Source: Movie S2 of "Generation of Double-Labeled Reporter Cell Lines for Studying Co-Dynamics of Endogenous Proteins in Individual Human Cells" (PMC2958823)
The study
The authors tag proteins at their own gene loci in H1299 human non-small cell lung carcinoma cells by inserting a fluorescent protein as an extra exon. They make a clone carrying two tagged parts of the thioredoxin antioxidant system, thioredoxin 1 (Trx-CFP) and thioredoxin reductase 1 (TrxR1-YFP), and follow both in single living cells.

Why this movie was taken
It is the yellow channel of a time-lapse of this clone treated with camptothecin (CPT, 10 µM), a drug that evokes oxidative stress. Yellow shows TrxR1-YFP; Trx-CFP and the mCherry-tagged proteins used to outline cells and nuclei are not shown here. Single panel, widefield fluorescence, 20× magnification, one frame per 20 min for 38 h. The printed clock (h:min) runs from -02:00 to 36:00, with drug added at time 0. No scale bar.

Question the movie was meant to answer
Do the level and location of TrxR1-YFP within individual cells change after the drug is added, and if so when, and how alike are the cells?

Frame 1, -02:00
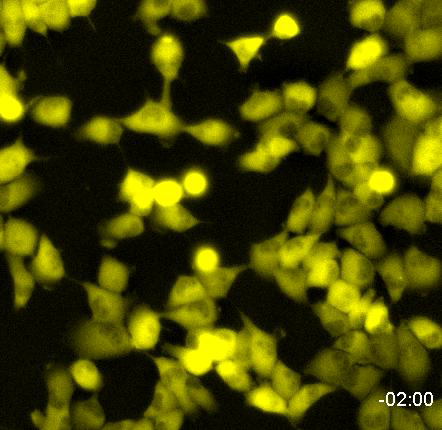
These H1299 lung carcinoma cells carry a working redox relay: thioredoxin reductase 1 uses NADPH to re-reduce thioredoxin 1, which in turn reduces peroxiredoxins, ribonucleotide reductase and other oxidised proteins. Because TrxR1-YFP is made from its own locus, its signal reports the balance of native-promoter synthesis, degradation and dilution by growth, but not enzyme activity. Camptothecin will trap topoisomerase I on DNA, causing breaks when replication forks collide with it, and it also evokes oxidative stress. H1299 cells lack p53, so any response must run through other routes; Nrf2, a known activator of the TrxR1 gene, is a candidate.

Two hours before drug, the population looks healthy and adherent, with spread cells packed into islands and others extending thin processes to neighbours. TrxR1 fills the cell bodies diffusely; a slightly dimmer oval nucleus in many spread cells fits a mainly cytosolic enzyme, although in widefield the cytoplasm above and below blurs that contrast. Cells already differ markedly in signal, even between neighbours. The brightest are compact or round, probably some in mitosis and others loosely attached, and their thickness and saturation exaggerate their TrxR1 content. Spread cells are therefore the fairer baseline for judging the drug response.

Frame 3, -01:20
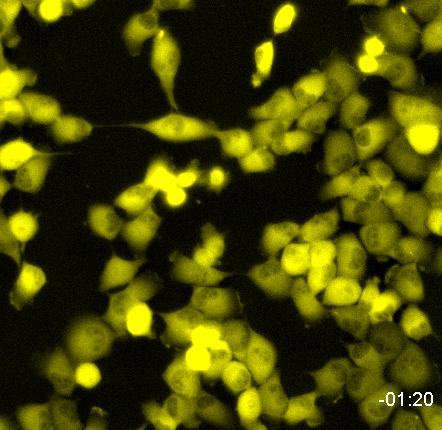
The population is cycling actively before the drug arrives, and several of the bright round cells now prove to be mitotic. The lone round cell in the central gap and another at the edge of the right-hand island each become a pair by -01:40. Near the upper right, a compact cell rounds up by -01:40 and has split by -01:20. Actomyosin tension and loosened adhesions probably drive the rounding, then relax as daughters reattach.

The central daughters already look dimmer and flatter by -01:20. Loss of a large share of TrxR1 by degradation in 20 minutes is unlikely; respreading into a thinner cell explains the change better. Division shares the enzyme between daughters without necessarily altering its concentration.

Spread cells crawl and rearrange but show no consistent shift in TrxR1 level or location. Continued proliferation also implies that some cells will be replicating DNA when camptothecin arrives, the state most vulnerable to it.

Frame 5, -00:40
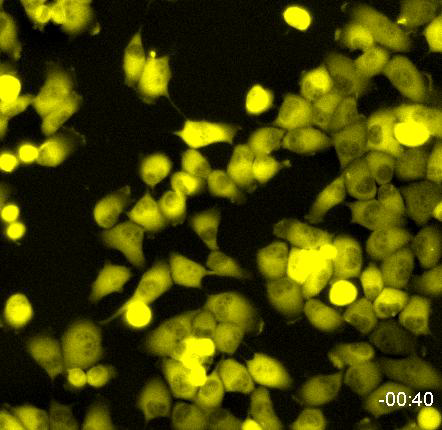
The untreated cells are still cycling and pass through rounding, division and respreading within about an hour. Two cells at the left edge round up by -01:00, and each has become a pair by -00:40. The round cell at lower left divides by -01:00, and its daughters are already dimmer at -00:40. The upper-right pair has flattened into ordinary-looking cells, and the bright central cluster has opened into separate cells with visible nuclei. This supports the earlier reading that much of the extreme TrxR1-YFP brightness reflects cell thickness.

In the central gap, the spindle-shaped cell withdraws its long process and becomes shorter and brighter, probably as contraction gathers the same TrxR1 into a thicker body; new synthesis is possible but less likely this fast. Not every bright cell is dividing: a round one below the centre has stayed undivided since -01:20.

Nuclei look crisper mainly because focus improved, so I infer no TrxR1 relocation. The pre-drug baseline is one of strong, shape-linked fluctuation without a shared trend.

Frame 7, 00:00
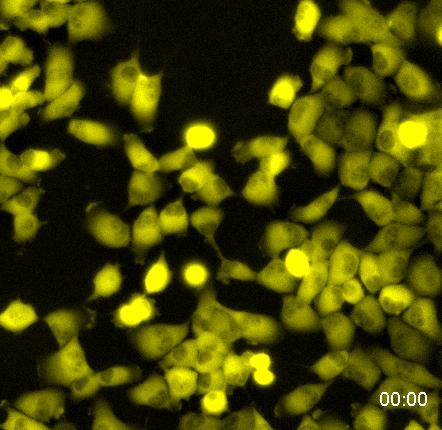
The population reaches drug addition still dividing, so these rapid TrxR1-YFP swings belong to the untreated cell cycle. A spread cell at the edge of the lower-central island rounds up by -00:20 and is a bright pair by 00:00. A round cell in the right-hand island splits by -00:20, and its daughters then dim as they flatten. The left-edge daughters have respread too, exposing dimmer nuclei.

Two earlier readings need correcting: the central-gap spindle cell was probably entering mitosis, since it has become round, and the "undivided" cell below the centre is now two-lobed and probably dividing late.

Spread cells show no shared change in TrxR1 level or location. At time zero, camptothecin has had no time to alter this slowly reporting protein. It meets an unsynchronised population: S-phase cells can suffer fork collisions at once, whereas cells now in mitosis should largely escape that damage until they next replicate. This could make later responses uneven.

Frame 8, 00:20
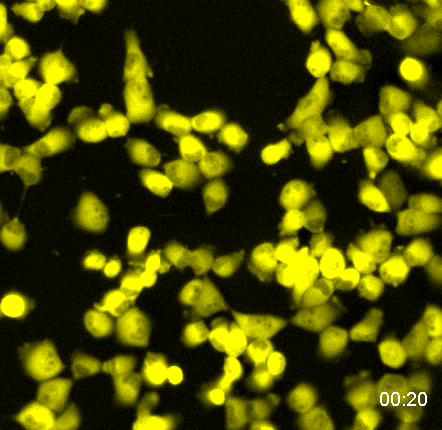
Around drug addition the population contracts: many spread cells become compact, gaps open within islands, and the thin process linking two central cells is no longer seen. Neighbours also rearrange much more than in any pre-drug interval, so many cells cannot be traced reliably. A few landmarks, such as the round cell at the left edge and the wedge-shaped lower-central cell, suggest this is still roughly the same field.

Camptothecin can trap topoisomerase I within minutes, but such prompt, widespread retraction more likely reflects handling: medium flow, cooling or a pause that the clock may not show would weaken adhesion or raise actomyosin tension. A direct drug effect remains possible.

TrxR1-YFP looks brighter in many cells, but 20 minutes is short for transcription, translation and YFP maturation. Thicker bodies, overlap and perhaps refocusing explain it better than induction. Dimmer nuclei remain visible in some cells, with no clear relocation. The spread-cell baseline is therefore temporarily disturbed.

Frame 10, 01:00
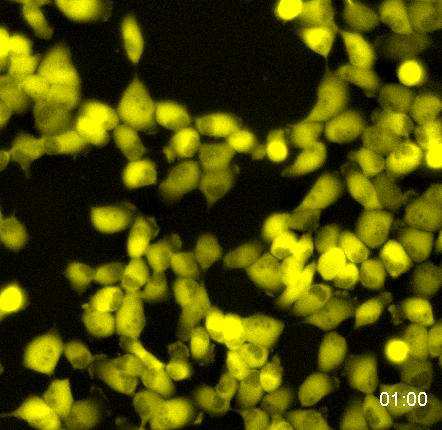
The population is recovering from the contraction around drug addition: cells respread and re-form contacts within 40 minutes. Crowded bright clusters in the lower half open into separate, flatter cells. Two small round neighbours left of centre, most likely daughters of a division that spanned drug addition, also respread into ordinary-looking cells. Actin-driven spreading and renewed adhesion probably underlie this. The quick reversal, with camptothecin presumably still present, strengthens the handling explanation over a lasting drug effect on the cytoskeleton.

TrxR1-YFP dims in many of these cells as they flatten, so the earlier brightening was probably not induction. The enzyme stays diffuse, with dimmer nuclei in several cells; their blurring at 00:40 is defocus, not nuclear entry.

Cells also stay motile: the two stacked cells in the upper gap move apart, still joined by a thin tether. A cell at lower right rounds up by 00:40 and is still round, probably entering mitosis, which would suggest that camptothecin has not yet stopped all cells already late in the cycle. The left-edge and upper-right round cells remain undivided, so they may be delayed in mitosis or only loosely attached.

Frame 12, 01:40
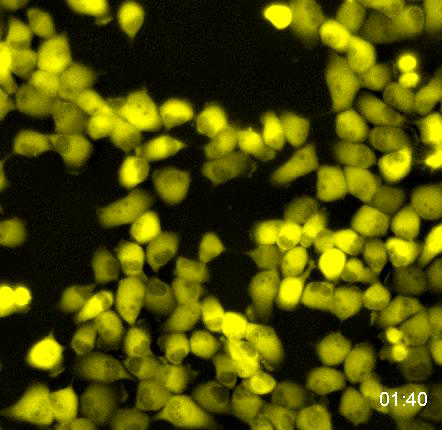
Camptothecin has not stopped cells already in mitosis from finishing it. The lower-right round cell becomes a pair by 01:20, and the left-edge and upper-right round cells do so by 01:40. These last two were therefore most likely slow mitoses rather than loosely attached cells. Chromosomes that are already replicated and condensed present no forks to collide with trapped topoisomerase I, so these cells probably escape that damage for now. The lower-right daughters are small and uneven, so their health is uncertain.

Whether new cells still enter mitosis is less clear. The polygonal lower-left cell contracts and brightens by 01:40, losing its nuclear detail, which could be early rounding. A p53-independent ATR–Chk1 checkpoint might later block G2 entry.

Motility continues: the tether in the upper gap thins and is gone by 01:40, its upper cell retracting into a teardrop. Spread cells keep diffuse TrxR1-YFP with dimmer nuclei, and no shared rise or relocation is visible yet.

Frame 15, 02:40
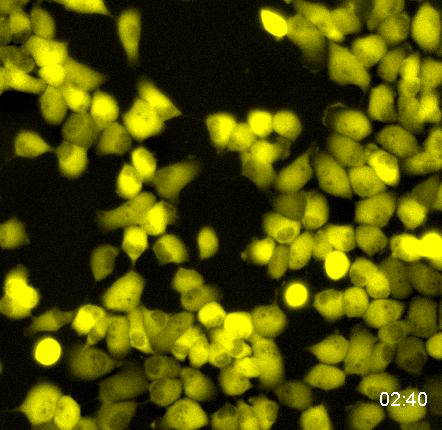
More than two hours into camptothecin, some cells still appear to enter mitosis. The contracting lower-left cell becomes a smooth sphere by 02:40, and a bright cell left of the right-hand island rounds up, separating from its neighbours. Both were probably past S phase when the drug arrived, so they carried few fork-collision breaks; S-phase cells would reach a G2 checkpoint only later. Neither has divided yet, so mitotic delay or detachment remains possible, though neither blebs.

Recent daughters complete their exit. The upper-right pair elongates and reattaches, the left-edge pair spreads into an irregular cluster, and the small lower-right daughters lose their compact brightness among their neighbours, easing the earlier doubt about their health.

Crawling cells also open the central space: the teardrop cell elongates, and the chain linking the left and central groups parts, leaving a faint strand. TrxR1-YFP intensity still follows these shape changes; spread cells show no shared rise or nuclear entry, so any induction remains undetected.

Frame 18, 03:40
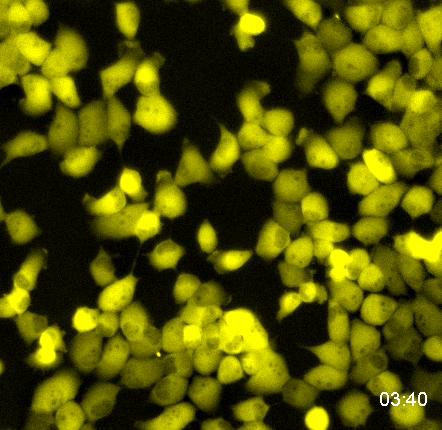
Mitosis still runs to completion more than three hours into camptothecin. The lone round cell left of the right-hand island has divided by 03:00, the lower-left sphere elongates and is a pair by 03:20, and a third round cell in the right-hand island splits by 03:20. This resolves the doubt about delay or detachment in the first two. All three had probably finished replication before the drug arrived. A polygonal cell at the bottom edge rounds into a bright sphere by 03:40, probably a new entry from G2; if S-phase cells are being held by a checkpoint, such entries should soon become scarce.

Crawling also persists. The cell at the left of the central cluster loses its faint strand, peels from its neighbours and moves into the gap, trailing a thin tail by 03:40, which suggests intact actin protrusion and adhesion turnover.

TrxR1-YFP remains diffuse, with no shared rise or nuclear entry in spread cells.

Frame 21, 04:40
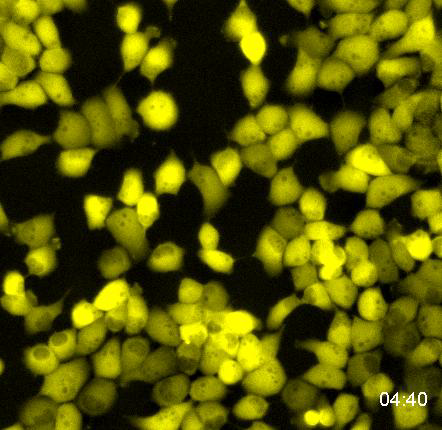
Mitosis is still being completed, but fresh entry may now be thinning out. The bottom-edge sphere stays round at 04:00, becomes a pair by 04:20 and remains compact at 04:40, confirming it as a late-G2 cell that divided on a roughly normal timetable. The lower-left daughters meanwhile flatten and show clear dimmer nuclei. I see no unambiguous new mitotic sphere this hour. That fits an emerging ATR–Chk1 block, but so few divisions prove little. The large cell in the upper-left gap rounds up yet keeps two dark internal spots. If these are nucleoli, its nucleus has not broken down, so it is contracted or at most preparing for mitosis.

Crawling remains vigorous: one cell leaves the top of the central cluster and reaches the bright cell above, while another joins the cluster from the right.

TrxR1-YFP still tracks thickness. A dim, spread wedge cell sits beside compact bright neighbours, with no shared rise or relocation.

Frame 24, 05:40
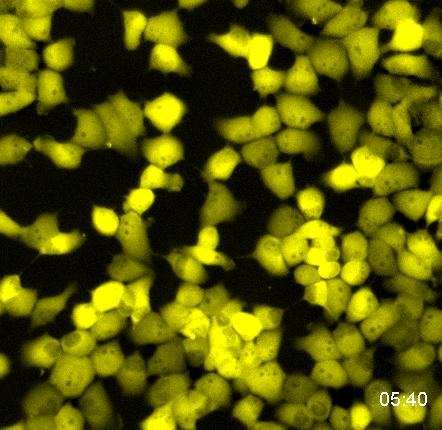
Visible cell division pauses this hour while crawling continues. The bottom-edge daughters lose their round brightness by 05:00 and, by 05:40, appear to have respread with dim oval nuclei, completing mitotic exit. I see no clear new mitotic sphere or division. The large upper-left-gap cell becomes angular and keeps its dark spots, so it was contracted rather than entering mitosis. A second hour without clear entry strengthens the idea of an ATR–Chk1 block, but chance remains possible.

Actin-driven protrusion still reshapes contacts: a cell in the central gap extends a broad front by 05:00 and reaches that large cell by 05:20. Its neighbour elongates behind it, forming a chain, then puts out a blunt lobe sideways by 05:40.

TrxR1-YFP shows no shared rise. Small dark spots, probably nucleoli excluding the enzyme, stand out against surrounding signal. Camptothecin is known to disturb nucleoli, but focus could explain their clarity; nuclear entry is not established.

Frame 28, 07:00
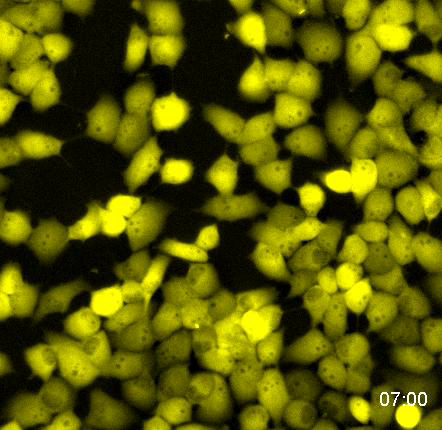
The population shows no new division by seven hours in camptothecin, and the one candidate is probably not mitotic. A polygonal cell at the lower-right edge rounds from 06:00 and is a bright, smooth sphere by 06:40, still undivided at 07:00. In the companion mCherry recording its nucleus stays compact and clearly smaller than the cell, whereas the bottom-edge cell that divided at 04:20 had mCherry throughout the sphere, as expected once the nuclear envelope breaks down. This is better read as an interphase cell that has contracted, so missing mitotic entry still fits an ATR–Chk1 block.

TrxR1-YFP location now deserves more attention. In many spread cells I see dark spots, presumably nucleoli, within nearly even signal, with little of the dimmer oval that marked nuclei earlier. The nuclear-to-cytoplasmic ratio has edged up from about 1.0 before drug to about 1.15. That could mean the enzyme is accumulating in the nucleoplasm, but thicker nuclear regions could mimic it. Several lower-island cells keep dim ovals, so any shift is uneven. I see no clear shared rise in level.

Adhesions keep turning over: the lobed cell in the central gap withdraws its protrusion, leaves the chain and compacts, probably brightening by thickening. The dim triangular cell nearby stretches sideways to the right-hand group, and the bright upper-centre pair separates.

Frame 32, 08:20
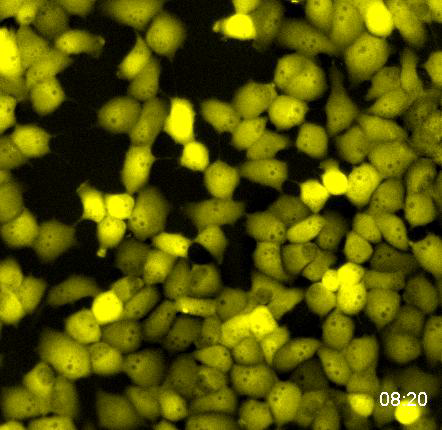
TrxR1-YFP is increasingly even between nucleus and cytoplasm, which strengthens the suspicion of a nuclear shift eight hours into camptothecin. Across all the islands, many spread cells keep one or more dark, presumably nucleolar spots in nearly uniform signal, and fewer show the dimmer nuclear oval seen before drug. The median nuclear-to-cytoplasmic ratio is now about 1.2, and only about a fifth of cells still have nuclei dimmer than the surrounding cytoplasm, against about half at drug addition. Persistence through successive frames makes a brief focus shift less likely. Several lower-island cells retain dim ovals, so the response is uneven. Spread cells show no shared rise in level.

Division looks absent: I see no new pair. The lower-right sphere stays round 100 minutes after rounding, but it keeps a compact nucleus in the mCherry recording, so contraction explains it better than mitotic delay.

Motility persists. In the central gap, the compact bright cell elongates, crawls away from its left neighbour and rounds again against the large bright cell; that neighbour is left with a thin process, so adhesion remains dynamic.

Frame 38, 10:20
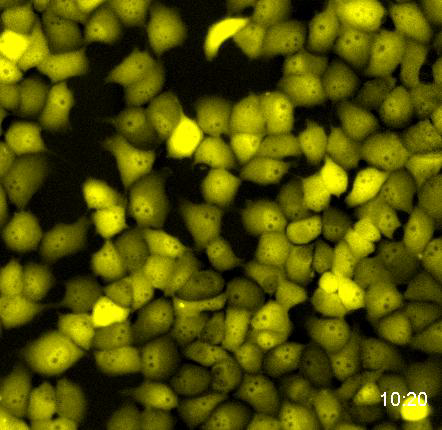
TrxR1 is now probably becoming nuclear-enriched: about ten hours into camptothecin, some nuclei look brighter than their surrounding cytoplasm rather than merely equal to it. The large spread cell beside the bright left-central cluster shows this best, with a brighter zone around its dark, presumed nucleoli sharpening from about 09:00 and persisting to 10:20. Others in the upper-central and lower-left groups look similar, and the median nuclear-to-cytoplasmic ratio reaches about 1.3. Greater thickness over the nucleus is an unlikely cause: Trx-CFP, recorded in the same cells, keeps its ratio near 1.4 while that of TrxR1 climbs. Import, reduced export, nuclear retention or selective loss from the cytoplasm could drive the shift. The response is uneven, and I see no shared rise in level; the cytoplasm of most cells is dimming.

I see no clear division. The lower-right sphere starts to lose its symmetry from about 09:40 but stays bright and keeps one nucleus in the mCherry recording, so it is a contracted cell rather than one held in mitosis.

Motility remains intact. The compact central-gap cell dims as it spreads beside its large bright neighbour, while a bright upper-gap cell elongates into a crescent.

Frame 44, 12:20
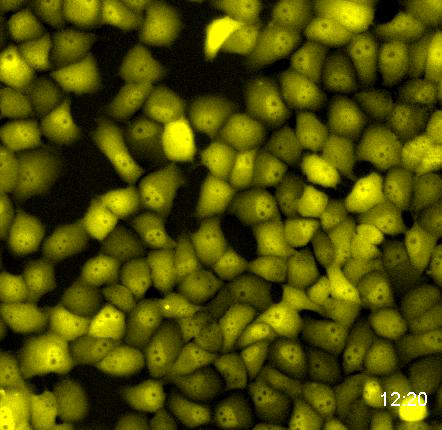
TrxR1 is now concentrated in many nuclei relative to cytoplasm, and the case for true redistribution is stronger. In the large spread cell beside the left-central cluster, and in another across the small gap to its right, the enzyme fills a sharply bounded zone around dark, presumed nucleoli, clearly brighter than the cytoplasm by 12:20. The slender cell above and a tapered cell below develop similar nuclei from about 11:20. A lower-central cell that had a dim oval nucleus at 10:20 becomes nearly even. Thickness alone would not readily produce such edges, and the Trx-CFP ratio in the same cells has barely changed.

The dimeric enzyme carrying YFP should be too large for easy diffusion through nuclear pores, so assisted import, slower export or retention is likely, perhaps with loss of cytoplasmic enzyme. The timing is uneven: about 7 in 10 cells now exceed a ratio of 1.3, while others are nearly even.

Total signal does not rise; over the field it has slipped by about a tenth since 07:00. Cells still move: the bright left-central pair spreads and dims. I see no clear division, and the contracted lower-right cell stays compact, consistent with a population held out of mitosis.

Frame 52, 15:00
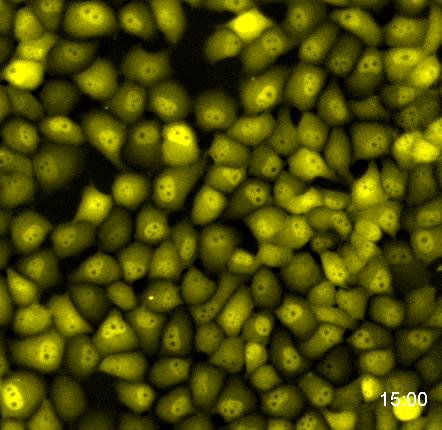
TrxR1 is now nuclear-enriched in most cells, and the contrast is deepening where it had already begun. The large spread cell beside the left-central cluster and its partner across the gap keep bright nuclei with sharp nucleoli throughout. A slender neighbour below acquires a clearly brighter nucleus from about 13:40, and the triangular lower-left cell by 14:40. The very bright upper-central cell shows its bright nucleus by 13:40 as its cytoplasm dims; saturation and thickness may have hidden this earlier. About nine cells in ten now have a ratio above 1.3, against one in four at 06:00, and the median is near 1.7.

The typical nucleus has kept its TrxR1 signal while its cytoplasm has lost about a third since 07:00. That excludes simple induction, but it fits either transfer and retention of existing enzyme or selective loss from the cytoplasm. Some broad cells in the middle still look nearly even, so timing varies between neighbours under the same drug, for reasons the movie does not show.

Cells also spread and close the slit between the central groups, so adhesion and motility persist. I see no clear division, consistent with a continuing cell-cycle block; the contracted lower-right cell stays compact and bright.

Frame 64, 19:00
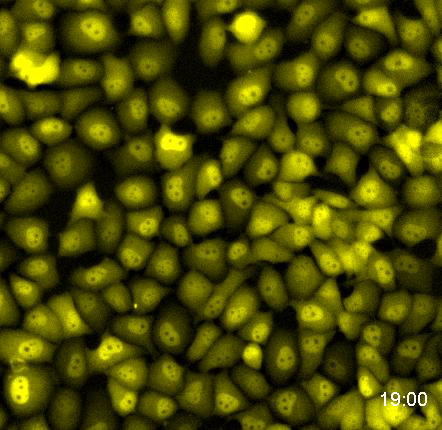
TrxR1 is now nuclear-enriched in nearly all cells, and one cell shows how quickly this can happen. The cell beside the small gap at the right has nearly even signal at 15:00; its nucleus stands out slightly by 15:40 and is clearly brighter than its dimming cytoplasm by 17:00. The large upper-left cell changes more slowly. Across the field the median nuclear-to-cytoplasmic ratio reaches about 1.8, and individual cells pass their half-way point mostly between about 10 and 15 hours. In most cells the nucleus has held its signal since 07:00 while the cytoplasm has dropped by about 40%. Transfer with nuclear retention and selective cytoplasmic loss both fit; induction does not. A few broad cells remain nearly even.

The contracted lower-right cell turns angular from about 16:00, shows dark, presumed nucleoli by 16:40 and is spreading by 19:00. With one nucleus throughout, it has recovered from a contraction rather than slipped out of mitosis.

Very bright cells now look stressed or contracted: the upper-centre one rounds up, and the left-central one becomes angular. I see no clear division, and no blebbing that would establish death.

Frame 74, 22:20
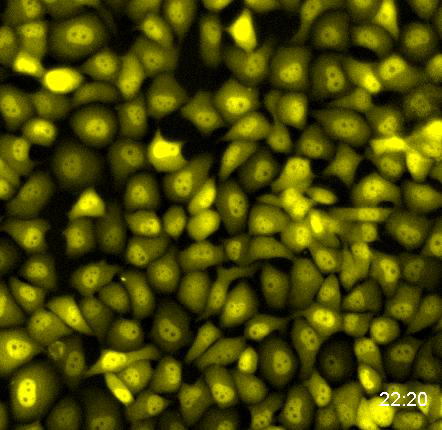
TrxR1 appears to have settled into a new nuclear-enriched state in most cells. In the large spread cell left of the bright left-central cell, and in its much dimmer neighbour below, the nucleus stays brighter than the cytoplasm from 19:00 to 22:20, with little further gain. Because cells of very different total signal keep the same pattern, location seems largely separate from abundance. Import, export and retention have probably reached a new balance. A few broad cells remain nearly even, and I see no shared rise in level.

Adhesion and contraction remain active. The upper-centre cell, which had rounded, becomes angular by 20:40, so neither mitosis nor terminal rounding explains it. The upper-left bright cluster separates, one member becoming a smooth oval, while the left-central bright cell pulls into concave edges beside a widening gap. A triangular lower-left cell stretches into a spindle.

I see no clear division, consistent with continued arrest. A ring of small vesicles drifting among lower-left cells may be the remains of a dead cell, but I did not see its death.

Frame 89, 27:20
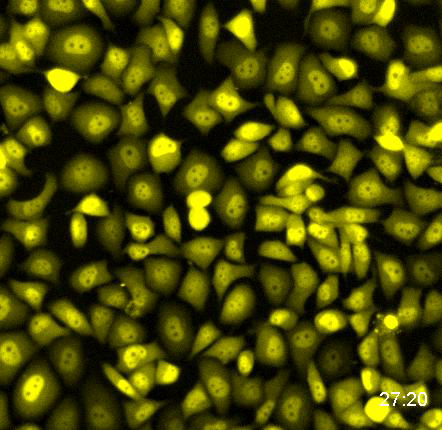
By about a day into camptothecin, the population is shifting from adapting to failing, and one cell now visibly dies. A compact cell among the lower-right cells is still a smooth sphere at 25:20, blebs abruptly by 25:40 and is a bright core ringed by small fragments by 27:00. This looks like apoptosis, which must be p53-independent here, perhaps driven by unrepaired fork breaks. It also makes the drifting vesicle ring, now farther along among the lower-left cells, more credible as cell remains.

Many survivors contract and narrow, opening gaps between islands: the area covered by cells falls from about 70% of the field at 22:20 to about 63%, probably through weakened adhesion or cell shrinkage. Two central neighbours round into a bright doublet by 25:40, but they were already separate cells at 22:20, so this is not a division. Two cells above them become smooth, bright ovals by 26:40.

Compaction explains their brighter TrxR1-YFP better than induction. Broad, spread cells show no matching rise and keep TrxR1 enriched in nuclei around dark nucleoli, so redistribution persists as neighbours diverge in fate.

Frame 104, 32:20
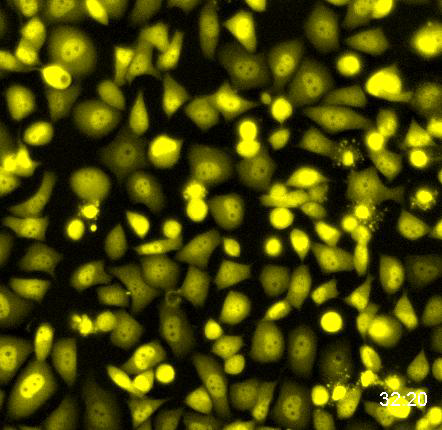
The population has moved from isolated death to a wave of apoptosis-like death, in cells that had survived camptothecin for more than a day. The left-central triangular cell fragments by 29:00, cells at upper right and lower right bleb by 30:00, and others follow, including the upper member of the central doublet by 32:20. One right-central cell is still spread at 30:40, is a blebbed ball by 31:20 and is a core among scattered fragments by 32:20, so execution is fast after a long, variable delay. Caspase activation driving actomyosin contraction and blebbing is likely. Fragments retain TrxR1-YFP, which argues against immediate membrane rupture.

That right-central cell was only moderately bright, so high TrxR1 signal does not mark all doomed cells. Other cells round into smooth spheres without fragmenting, so their fate is open. The very bright upper-left cell meanwhile develops a round compartment that excludes TrxR1, small at 28:20 and prominent by 32:20, perhaps a swollen vacuole or an engulfed fragment.

Spread survivors keep TrxR1 enriched in the nucleus, at close to twice the cytoplasmic signal. The large cell above the doublet looks more even in the last frames, but its brighter nucleus can still be made out and blur explains the softening, so I see no reversal.

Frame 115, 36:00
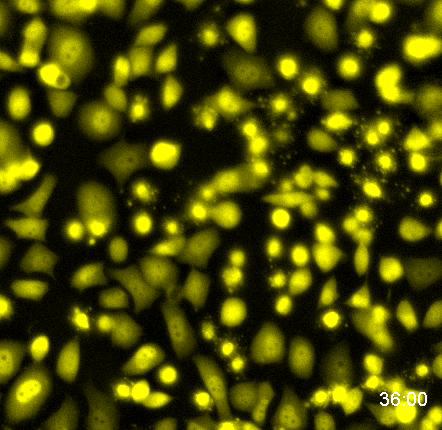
Apoptosis-like death accelerates, mostly in the central and right-hand groups, while many lower-left cells stay attached. The spread cell beneath the vertical doublet keeps its shape at 33:00, blebs by 33:40 and is a core among fragments by 34:40; the spindle cell to its upper right contracts and blebs between 33:40 and 34:00. Such switch-like collapse fits caspase-driven contraction after a long, variable build-up of damage.

A smooth lower-right sphere blebs by 33:40, so some of the earlier spheres were approaching death, although one near the centre stays smooth. A small blebbing cell beside the doublet fades by 34:40, perhaps leaking TrxR1 through a ruptured membrane, or lifting out of focus. By contrast, the large cell above the central doublet, its nucleus still clearly brighter at 34:00, stretches rightward to the dead cells, still motile.

Spread survivors, such as the large lower-left cell, keep nuclear TrxR1: the median ratio is still near 1.95 at 34:00–35:00, so relocation does not reverse while cells live. Overall, TrxR1 shifts toward the nucleus over roughly 7–19 hours without a shared rise, yet neighbours differ in timing and fate; whether relocation protects them remains untested here.

